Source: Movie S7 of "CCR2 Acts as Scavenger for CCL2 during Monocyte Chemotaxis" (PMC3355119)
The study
The authors expose freshly isolated, untransfected primary human monocytes to a fluorescent form of the chemoattractant CCL2, released from a micropipette, and use time-lapse confocal microscopy to ask how the cells and their own CCR2 receptors deal with the chemokine.

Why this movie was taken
It tests the effect of moving the attractant source. The pipette dispenses 100 nM CCL2-mCherry at constant backpressure, and its position is changed several times during recording. No inhibitor is mentioned. Cells sit on glass coated with poly-D-lysine and Matrigel, at 37°C. Single panel: grey is the transmitted-light (DIC) image; red is CCL2-mCherry fluorescence, so it marks the chemokine itself, not the receptor. One frame every 5 s, 63× objective; the printed clock (mm:ss) runs from 00:00 to 18:45. No scale bar.

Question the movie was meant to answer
When the chemokine source is moved, what happens to the shape and orientation of the cells, and to the amount and location of the red signal?

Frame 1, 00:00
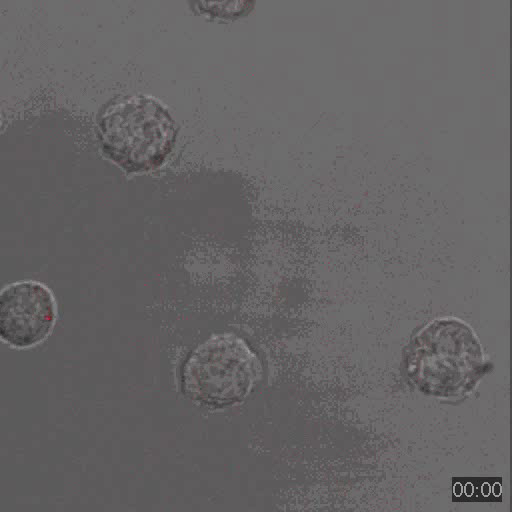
These are primary human monocytes, blood leukocytes that find inflamed tissue by reading CCL2 with CCR2, a G-protein-coupled receptor on their surface. In work on monocytes and other leukocytes, unevenly occupied receptors signal through Gi to bias actin polymerisation, so a front forms where signalling is strongest and myosin contracts the rear. Ligand-bound CCR2 can also be internalised, carrying chemokine into endosomes, so a monocyte may consume the cue it follows. Because the mCherry is on CCL2 and the receptor is unlabelled, signal in a cell reports captured chemokine, not where all its CCR2 sits. Moving the pipette will test whether cells reorient and whether uptake follows the source.

At the start the monocytes look unpolarised: they are nearly round, with granular interiors and slightly ruffled margins, and none has a broad leading lamella or a clear tail. One carries a small dark knob on its margin, which alone does not establish a direction. CCL2-mCherry is scarce, apart from a compact spot just inside the edge of the smooth-rimmed cell cut off by the field border. That spot is probably chemokine already bound or endocytosed, though autofluorescence is possible. The fainter specks elsewhere are close to noise, and no pipette or gradient is discernible yet.

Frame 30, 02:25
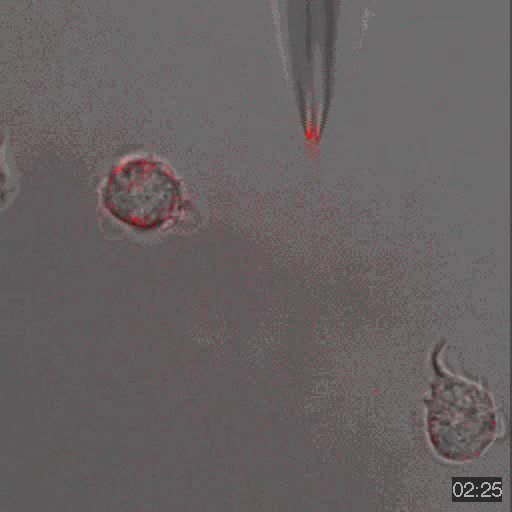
The monocytes are now capturing CCL2 and beginning to extend protrusions, but neither has a stable front yet. At 00:30, within 5 s of the last pipette-free view, the nearer cell already carries CCL2-mCherry on its margin, first and most strongly on the side facing the source. At 00:35 that side stands about four times as far above background as the opposite side. The rim closes around the cell within seconds and evens out by about 02:00, so usable CCR2 is probably all over the surface and the early bias reports where ligand arrives. Label inside the outline then rises, roughly doubling between 01:35 and 02:10, and turns patchy. These spots probably include endosomes, though clusters on the upper membrane would look similar.

This cell throws out a broad ruffle on its source-facing side at 02:00, but by 02:25 the remaining folds sit off-axis, so its polarity is still exploratory. The farther monocyte holds much less chemokine, yet ruffles on its source-facing side and then extends a slender, curved process, consistent with receptor-driven actin assembly at low occupancy.

The abrupt early shifts and loss of neighbours look like repositioning or loose attachment, not chemotaxis.

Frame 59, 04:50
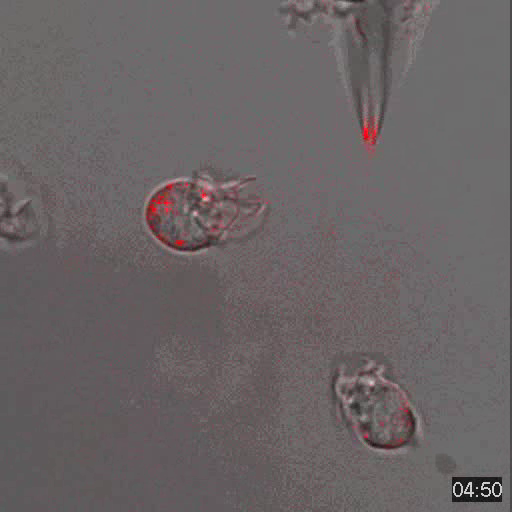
Both monocytes have now polarised and are crawling, each keeping a front broadly toward the source while remodelling it. The nearer cell extends a process by 02:50, forks it by 03:15, swings to a single off-axis fold at 04:00, then rebuilds a ruffled front that spreads into a ribbed lamella by 04:50; its opposite side is smooth and rounded. This suggests a persistent polarity axis on which competing actin protrusions are tried and withdrawn. The farther cell's process also veers off-axis at 04:00 before its ruffles return toward the source.

The gap between the cells shrinks steadily by more than a cell diameter, which field repositioning cannot explain. The pipette shifts away from the nearer cell, so crawling brings it no closer.

Captured CCL2-mCherry coarsens into clusters in the nearer cell's body, mostly rearward, with one near the front's base. Probably endosomes are collecting behind the actin-rich front, though the thin lamella would also look dim.

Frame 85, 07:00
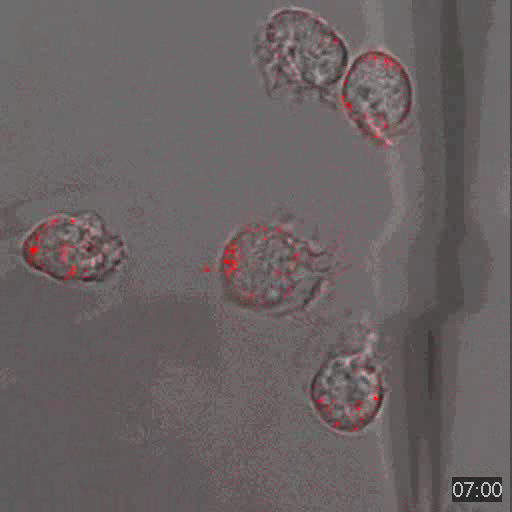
Five monocytes are now converging on the space around the last visible source, each crawling in repeated cycles of protrusion and retraction. The nearer cell withdraws its lamella and rounds up by 05:35, then spreads a branched, ruffled front by 06:40. The lower cell sends a slender process toward the tip by 05:30, draws it back, rebuilds a ruffled front and side veil by 06:20-06:40, and rounds again behind a thin process. Its doubled length at 06:15 is the field jumping mid-scan, not a stretch. Newcomers arrive from the left and from beside the pipette. Some shared displacement is field movement, but the shrinking distance between the nearer and lower cells requires migration.

The cell beside the pipette carries CCL2-mCherry on its ruffles at 06:40, so chemokine can bind at the front; the dim lamellae noted earlier need not lack CCR2. In other cells the clusters lie mainly rearward, probably in endosomes swept back as the cells advance, and the lower cell has gained label. A labelled speck follows the nearer cell's rear, perhaps on a retraction fibre.

By 07:00 the defocused shaft crosses the field with its tip out of view, but the fronts have not yet clearly turned.

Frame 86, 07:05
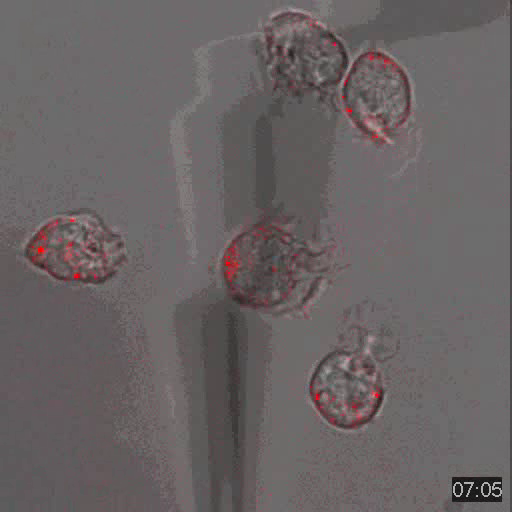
The monocytes have not yet responded to the repositioning. In 5 s the defocused pipette shaft sweeps across the field to lie over the central cell, yet every cell keeps its previous axis. The central cell's branched ruffles still extend from the same side, and its CCL2-mCherry clusters stay at the opposite, smooth rear. The left cell likewise keeps its blunt, ruffled front and labelled rear. The tip cannot be located, so the new gradient direction is unknown. In other leukocytes, receptor signalling shifts within seconds, but rebuilding an actin front usually takes tens of seconds or more, so this persistence is expected.

The lower cell now shows a thin, ruffled veil around its process toward the central space, and a faint arc lies ahead of the upper right cell, possibly a lamella edge. Both were probably at least partly hidden by the shaft rather than newly grown. No fresh rim of chemokine appears, so the signal still reflects earlier capture.

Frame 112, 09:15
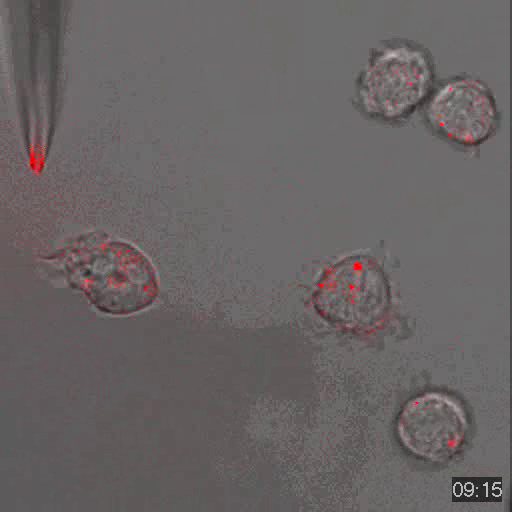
The left monocyte has reversed its polarity and now crawls toward the moved source, while the more distant cells lose or fail to align their fronts. At 07:25 its front still points toward the centre. Ruffles then spread around its lower side from 07:30, reach the flank nearest the tip by about 08:05, and form a branched front there by 08:55 as the last of the old front narrows into a tail. This looks like a U-turn, with the existing front steered around, probably by locally renewed CCR2 signalling. Most monocytes facing a reversed CCL2 gradient instead raise a new front at the old rear within a minute (PMC2855346), so this steered turn of nearly 90 s is the slower route. The cell's brightest CCL2-mCherry clusters stay at the old rear, which becomes the base of the new front; faint label lines the new rear from 07:55, and spots gather there only from about 09:10. The other four cells largely keep their spacing as the field shifts, so this cell's departure is real migration.

The central cell withdraws its old front and tests ruffles on several sides. The lower and upper right cells round up, as expected where the gradient is weak. CCL2-mCherry forms a haze near the tip but no strong new rim; the central cell's clusters stay partly source-facing, so stored ligand does not dictate the front.

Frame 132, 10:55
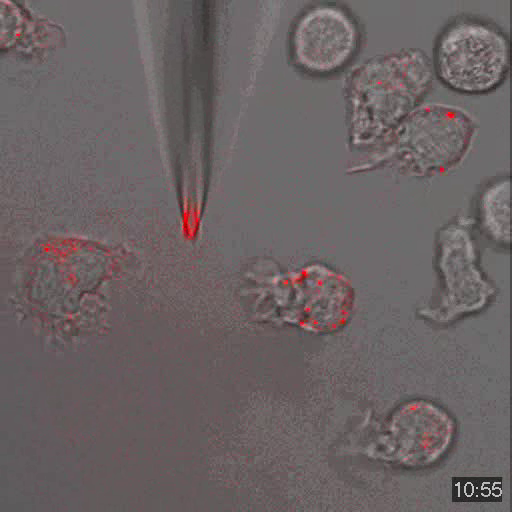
The monocytes regain polarity as the source comes back among them, each at a pace set by where its front already lay. The central cell was ruffling on its left flank by 09:50, before the tip arrived beside it at 10:00-10:05. It then extends that side toward the tip and by 10:40 narrows behind a branched front, so the new gradient probably reinforced existing protrusions. The upper cell of the upper right pair, with faint ruffles on that side already, widens them toward the tip by 10:05; the lower cell, rounded until then, ruffles sourceward at 10:10-10:15. The pair's other member sends out a slender process by 10:45. They had lost guidance but not responsiveness.

The left cell, now facing away, lags: it flattens and spreads a new veil along its far side by 10:40, and only by 10:55 does its former rear ruffle toward the tip while the far ruffles persist. Unlike its earlier U-turn, this may be a second front forming.

Bright CCL2-mCherry in the central cell roughly doubles between 09:00 and 10:55, both at the front's base and in the body behind, consistent with renewed uptake. The elongated newcomer carries no detectable label, so its shape need not reflect CCL2; the smooth round arrivals probably drifted in.

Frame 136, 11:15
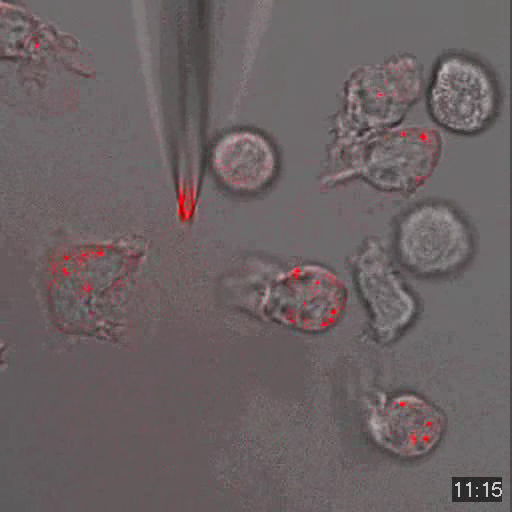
The monocytes are now closing on the source from both sides, and the left cell is resolving its split polarity in the tip's favour. It withdraws most of its opposite-facing ruffles and narrows its tip-facing corner into a ruffled process, with a remnant fold beside it, as expected if two fronts compete for actin and signalling. The central cell's branches broaden into a defocused veil, probably a lamella lifting off the glass, and its rear follows. The lower cell and upper right pair stay oriented toward the tip, while a monocyte entering at the upper left extends branches that way. The left and right cells approach each other, so this is migration, not field drift.

CCL2-mCherry resolves into brighter clusters in the left and lower cells, consistent with endosomal concentration.

The round cells slide up to two diameters in 20 s without a front, too fast for crawling. The unlabelled elongated cell travels sideways, so it too is probably drifting.

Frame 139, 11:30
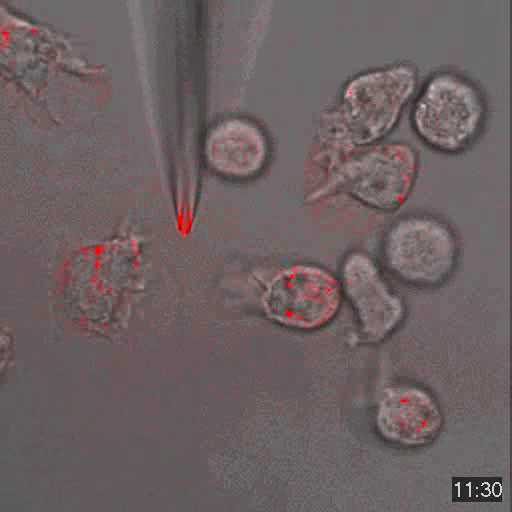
The left monocyte is consolidating its two competing fronts into one. Its tip-facing process and remnant fold give way to a continuous jagged ruffle along the side toward the tip and central cell while its old rear edge draws in, so actin assembly and rear contraction now probably share one axis. At the upper left, the entering monocyte advances and extends slender branches and a thin veil, one branch toward the source.

The upper right pair keep their fronts toward the tip. Their round neighbours shift similarly, so the pair's displacement need not be crawling. The lower cell trims its ruffles and rounds up, keeping only a thin process. The unlabelled cell replaces its ragged end with a blunt one, so it reshapes actively even if it drifts.

At 11:30 CCL2-mCherry signal jumps across the whole field, even over the unlabelled cell, and outlines change with it. A brief change of focal plane or a puff from the pipette would do this; uptake would not. The upper right cell's suddenly smooth body and the central cell's front-base spots in this view are therefore weak evidence for a uropod or for vesicle movement.

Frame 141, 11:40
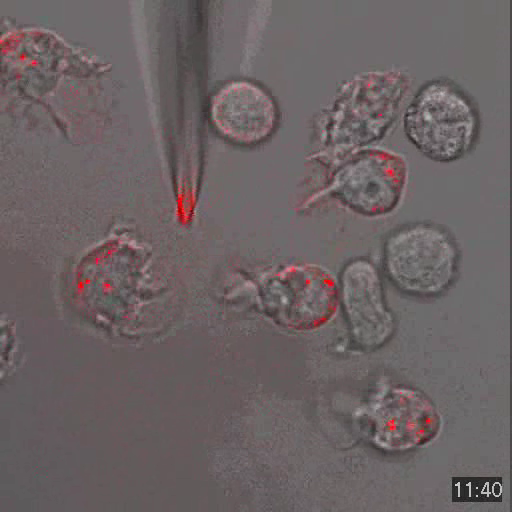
The left monocyte now has a single axis: a smooth, rounded rear with CCL2-mCherry just inside it, and a ruffled front that sends a thin, curved veil into the space below the tip. Its rear has advanced with the front, so contraction and actin protrusion are probably coupled again. The central cell pushes out a fan-like lobe ahead of a narrowed neck, while the lower cell renews its ruffles and veil, so its rounding was brief.

The field-wide rise in CCL2-mCherry has vanished, and label again lines the central cell's rear edge, where it lay before 11:30; it also gathers rearward in the lower upper-right cell, away from its slender process and faintly labelled veil. The upper cell of that pair looks ruffled throughout, with no smooth rear.

The round cell beside the pipette carries a faint, nearly even CCL2-mCherry rim, suggesting surface binding, yet forms no front. It keeps sliding along the shaft, so it is probably poorly attached.

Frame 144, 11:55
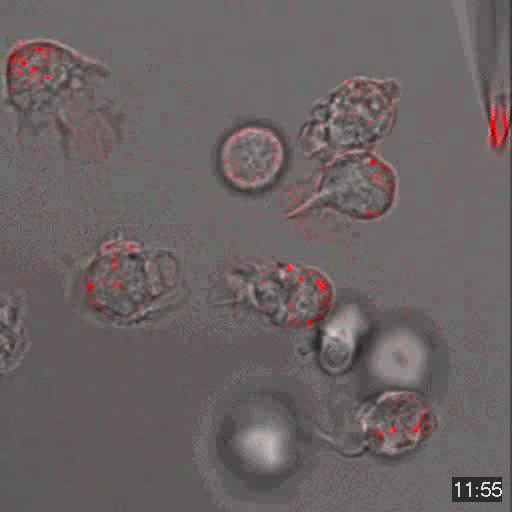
The attached monocytes keep migrating on the axes set by the previous source, although the pipette has just moved behind the upper right pair. It sweeps past the veil of the upper-left monocyte at 11:45, is drawn up to the field edge by 11:50 and reappears at 11:55, so there has been little time to rebuild fronts. Left and right cells still edge toward each other, probably through residual chemokine and persistent actin polarity. The upper right pair now have their rears to the source; the lower one keeps its slender process and faintly labelled veil, with CCL2-mCherry still clustered rearward.

Fronts are nonetheless being remodelled. The central cell's fan-like lobe collapses into ragged ruffles and a thin process, while the left cell's inward ruffle folds into loops and a labelled ruffle rises on its flank.

The unlabelled elongated cell abruptly tilts out of focus and round cells shift or blur, probably swept by fluid as the pipette moved; polarised cells hold, showing firmer adhesion. The rim-labelled round cell, if correctly tracked, retains its rim, suggesting limited internalisation so far.

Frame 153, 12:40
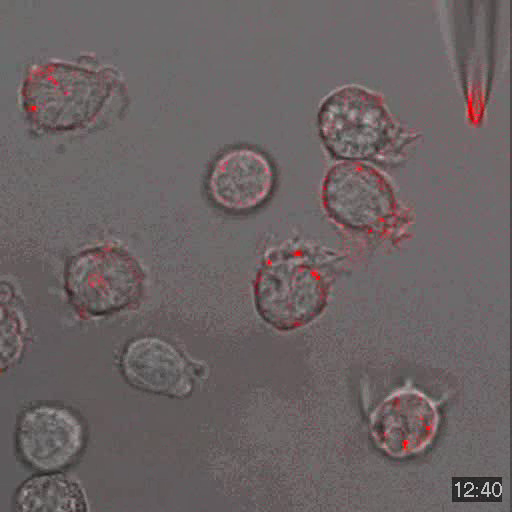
The monocytes are swinging their fronts toward the new source, in under a minute. At 12:00 the old axes persist; by 12:10 the lower cell of the upper right pair has withdrawn its process, and its CCL2-mCherry-labelled ruffles sweep around its lower margin to the right-hand side by 12:20. There they stay aimed well below the tip rather than at it, perhaps following the outflow. Its partner builds a ruffled front on the source side too, leaving a smooth former front. The central cell's ruffles travel around its upper margin, sending a process sourceward by 12:40. This sequential turning suggests locally biased actin assembly steers existing fronts, although the pair's upper cell may have formed a new one.

The central cell's old rear clusters now lie near its new front, so the front turned without them. The lower right cell redirects its veil and spikes upward, while the left cell rounds up, probably under weaker guidance. Label edging a dark vacuole in the lower right cell at 12:00–12:10 could mark a large endosome. The round cell keeps its rim label but remains unpolarised, so binding alone does not make a front.

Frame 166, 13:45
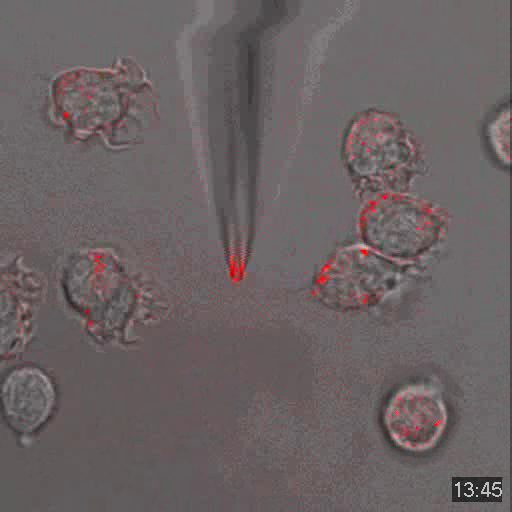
The central monocyte and the upper right pair complete their turn and crawl on toward the right-hand source, until the pipette moves behind them. The central cell gathers its scattered ruffles into one front by 13:10 and closes on the pair until the bodies touch, which is migration because the left-hand cells barely shift. Its CCL2-mCherry clusters, near the new front at 12:40, line the rear by 13:25, and the lower cell of the pair gains a similar rear arc. Polarity therefore turned first, and endosomes were probably swept back afterwards.

By 13:45 the tip lies between the two groups, too recently for this trio to reverse. The left cell, rounded until about 13:00, already had a veil on its lower right side at 13:25, so its present tip-facing ruffles partly predate the move. The lower right cell loses its spikes and rounds up.

The rim-labelled round cell never polarises, then is displaced between 13:25 and 13:35 and disappears, supporting weak adhesion.

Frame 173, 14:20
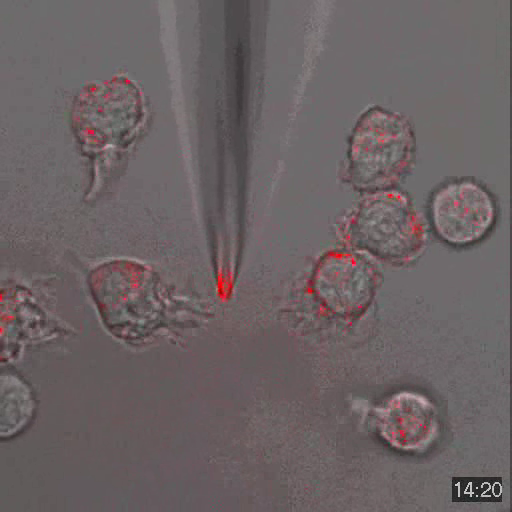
The monocytes now converge on the source from both sides, and the trio that had it behind them begin reversing within about 30 s. The central cell still has a veil on its old side at 13:55; by 14:00 that is withdrawn and spikes mark its former, CCL2-mCherry-rich rear, growing into a ruffled veil by 14:20. Unlike the earlier steered turns, this looks like a new front replacing an old rear. Human monocytes given CCL2 from a moved pipette usually flip this way in under a minute, whereas neutrophils mostly U-turn (PMC2855346). The nearby tip probably helps by giving a steep gradient, though a rapid sweep beneath the body is possible. Its touching neighbour gathers label at the old front by 14:00, perhaps collapsed ruffles, then ruffles opposite by 14:10. The upper cell loses its old ruffles and lags, with only low folds on its new side by 14:20.

Cells already facing the tip need no reversal: the left cell tapers at the rear and reaches out several processes. The lower right cell regrows a tip-facing process, so its rounding was temporary. The upper-left cell consolidates its branches into one process, but off-axis. The incoming round cell stays frontless and probably drifts.

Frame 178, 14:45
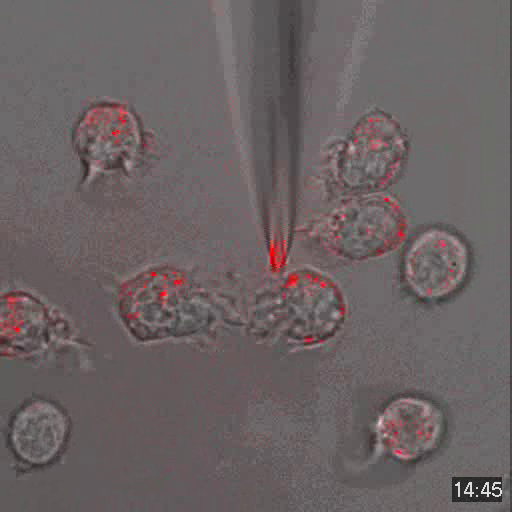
The trio's reversal is now complete: all three monocytes face the tip, and cells from both sides have nearly met beneath it. The central cell broadens its new veil into a folded front, crawls out of contact with its neighbour and leaves a smooth rear. The neighbour draws its ruffles into a pointed process by 14:35. The upper cell, the laggard, builds its low folds into a ruffled front by 14:25-14:35, so it was slow rather than unresponsive. The left cell advances, trailing a thin strand at its rear through 14:40, probably a retraction fibre.

CCL2-mCherry again sorts after polarity: spots appear along the central cell's new rear, but the brightest cluster remains on its tip-facing shoulder. Clusters brighten in the left cell, suggesting continued uptake, though focus may contribute.

Weaker guidance probably explains the outlying cells. The upper-left monocyte shortens its off-axis process and by 14:45 shows a small labelled ruffle toward the source, while the lower right cell's process bends away.

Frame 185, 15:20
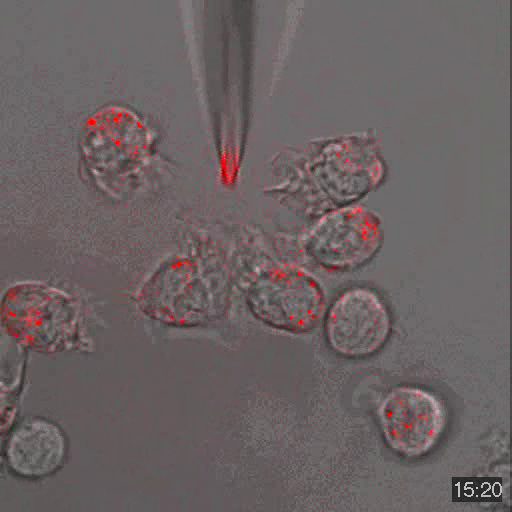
The monocytes tighten into a ring around the source, steering their fronts toward its new position. The tip withdraws upward by 14:50. The left and central cells' ruffles, which had met beneath it, turn upward from about 15:00 and become broad, feathery fronts by 15:20. Existing actin fronts were probably steered by the shifted gradient, though the left cell keeps a thin veil beneath its body. The upper cell of the right-hand pair extends its ruffles into a pointed front, while its partner withdraws its process by 15:10. The upper-left monocyte, no longer off-axis, spreads ruffles along its inward side, as expected from a nearer source. Opposing cells draw together, so this is migration.

CCL2-mCherry concentrates opposite the fronts in the upper-left cell and the pair's lower cell, consistent with rearward endosomes; the central cell still carries some near its front. The round cell slides into contact with the central cell without a front, probably drifting. The lower right cell regrows a curled, tip-facing veil.

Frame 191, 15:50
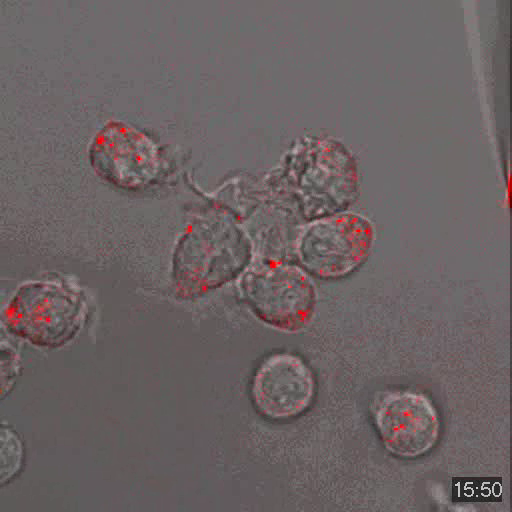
The monocytes go on crowding into the space the source had occupied, even as the pipette withdraws upward from about 15:30 and then moves to the far right. Residual CCL2, persistent fronts and contact could each hold them there. The left cell crawls more than half a diameter inward while the cells at the edges barely shift, so this is migration. The upper-left monocyte extends a slender process that reaches the cluster by about 15:35; its body then smooths and tapers behind a shorter front, leaving a forked strand whose owner is unclear. The upper right cell gathers its two processes into folded ruffles by 15:45.

The far-left cell spreads a wide veil by 15:35–15:40 and draws most of it back by 15:50, while its CCL2-mCherry gathers at the rear. The central cell instead compacts label into a bright spot at its front, perhaps a merging endosome or trapped ligand at a contact.

The round cell slides away, so touching the central cell created no firm bond. The lower right cell loses its veil. No cell has yet turned rightward, as expected within seconds.

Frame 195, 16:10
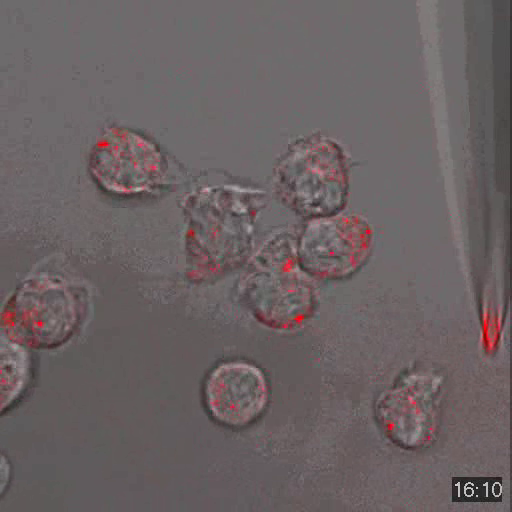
The monocyte nearest the new source responds first, while the clustered cells begin dismantling fronts aimed at the abandoned site. Once the tip descends close to the lower right cell at 15:55, that cell ruffles on its upper side, raises a knob by 16:00 and extends a folded, roughly tip-facing front by 16:10. This rapid recovery suggests it had lacked a strong gradient, not responsiveness.

The central cell draws its thin veil back into a short lobe, opening a gap in the cluster, and the upper right cell loses many ruffles and rounds up. By 16:05 it shows a fine source-facing spike, too slight to call a new front. Its partner stays smooth, with CCL2-mCherry clusters already facing the tip, again showing that stored ligand does not set the front.

The forked strand merges into the left cell's upper edge, so it probably belonged to that cell; its broad front still faces upward, with one corner pointing right. The far-left cell's renewed veil is unlikely to be tip-directed.

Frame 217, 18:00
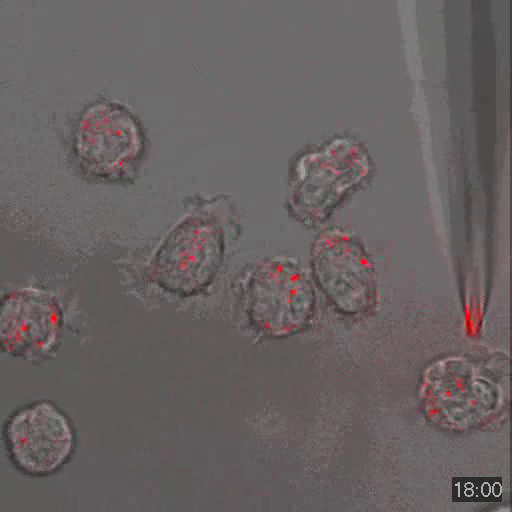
The lower right monocyte crawls to the source, parks against it and appears to stifle it, while distant cells lose alignment. It reaches the tip with a pointed process by 16:30, fans out a veil beneath and beyond it by 16:45, and its body follows. As it covers the tip, the free CCL2-mCherry haze around it fades to about 40% of its 16:20 level by 17:45, although the tip itself stays bright. When the tip retracts at 18:00 the haze returns within 5 s. The cell was therefore probably blocking or deflecting the outflow; uptake may add to this, but could not end so abruptly.

A large vacuole on its tip-facing side from 17:20 is probably a macropinosome or a pocket between folded ruffles, and shows no obvious CCL2-mCherry. The labelled clusters lie mainly on the opposite side.

In the former trio, the lower cell of the pair puts out a bleb-like bulge toward the tip at 16:25, replaced by low ruffles, and its clusters, tip-facing at 16:10, gather at the far end by 17:05: polarity again precedes sorting. Its partner elongates obliquely, and the central cell rounds up as its bright label declines. The left cell's front stays off-axis, and the upper-left and far-left cells round up, probably because the faded plume guides them poorly. The frontless round cell drifts away.

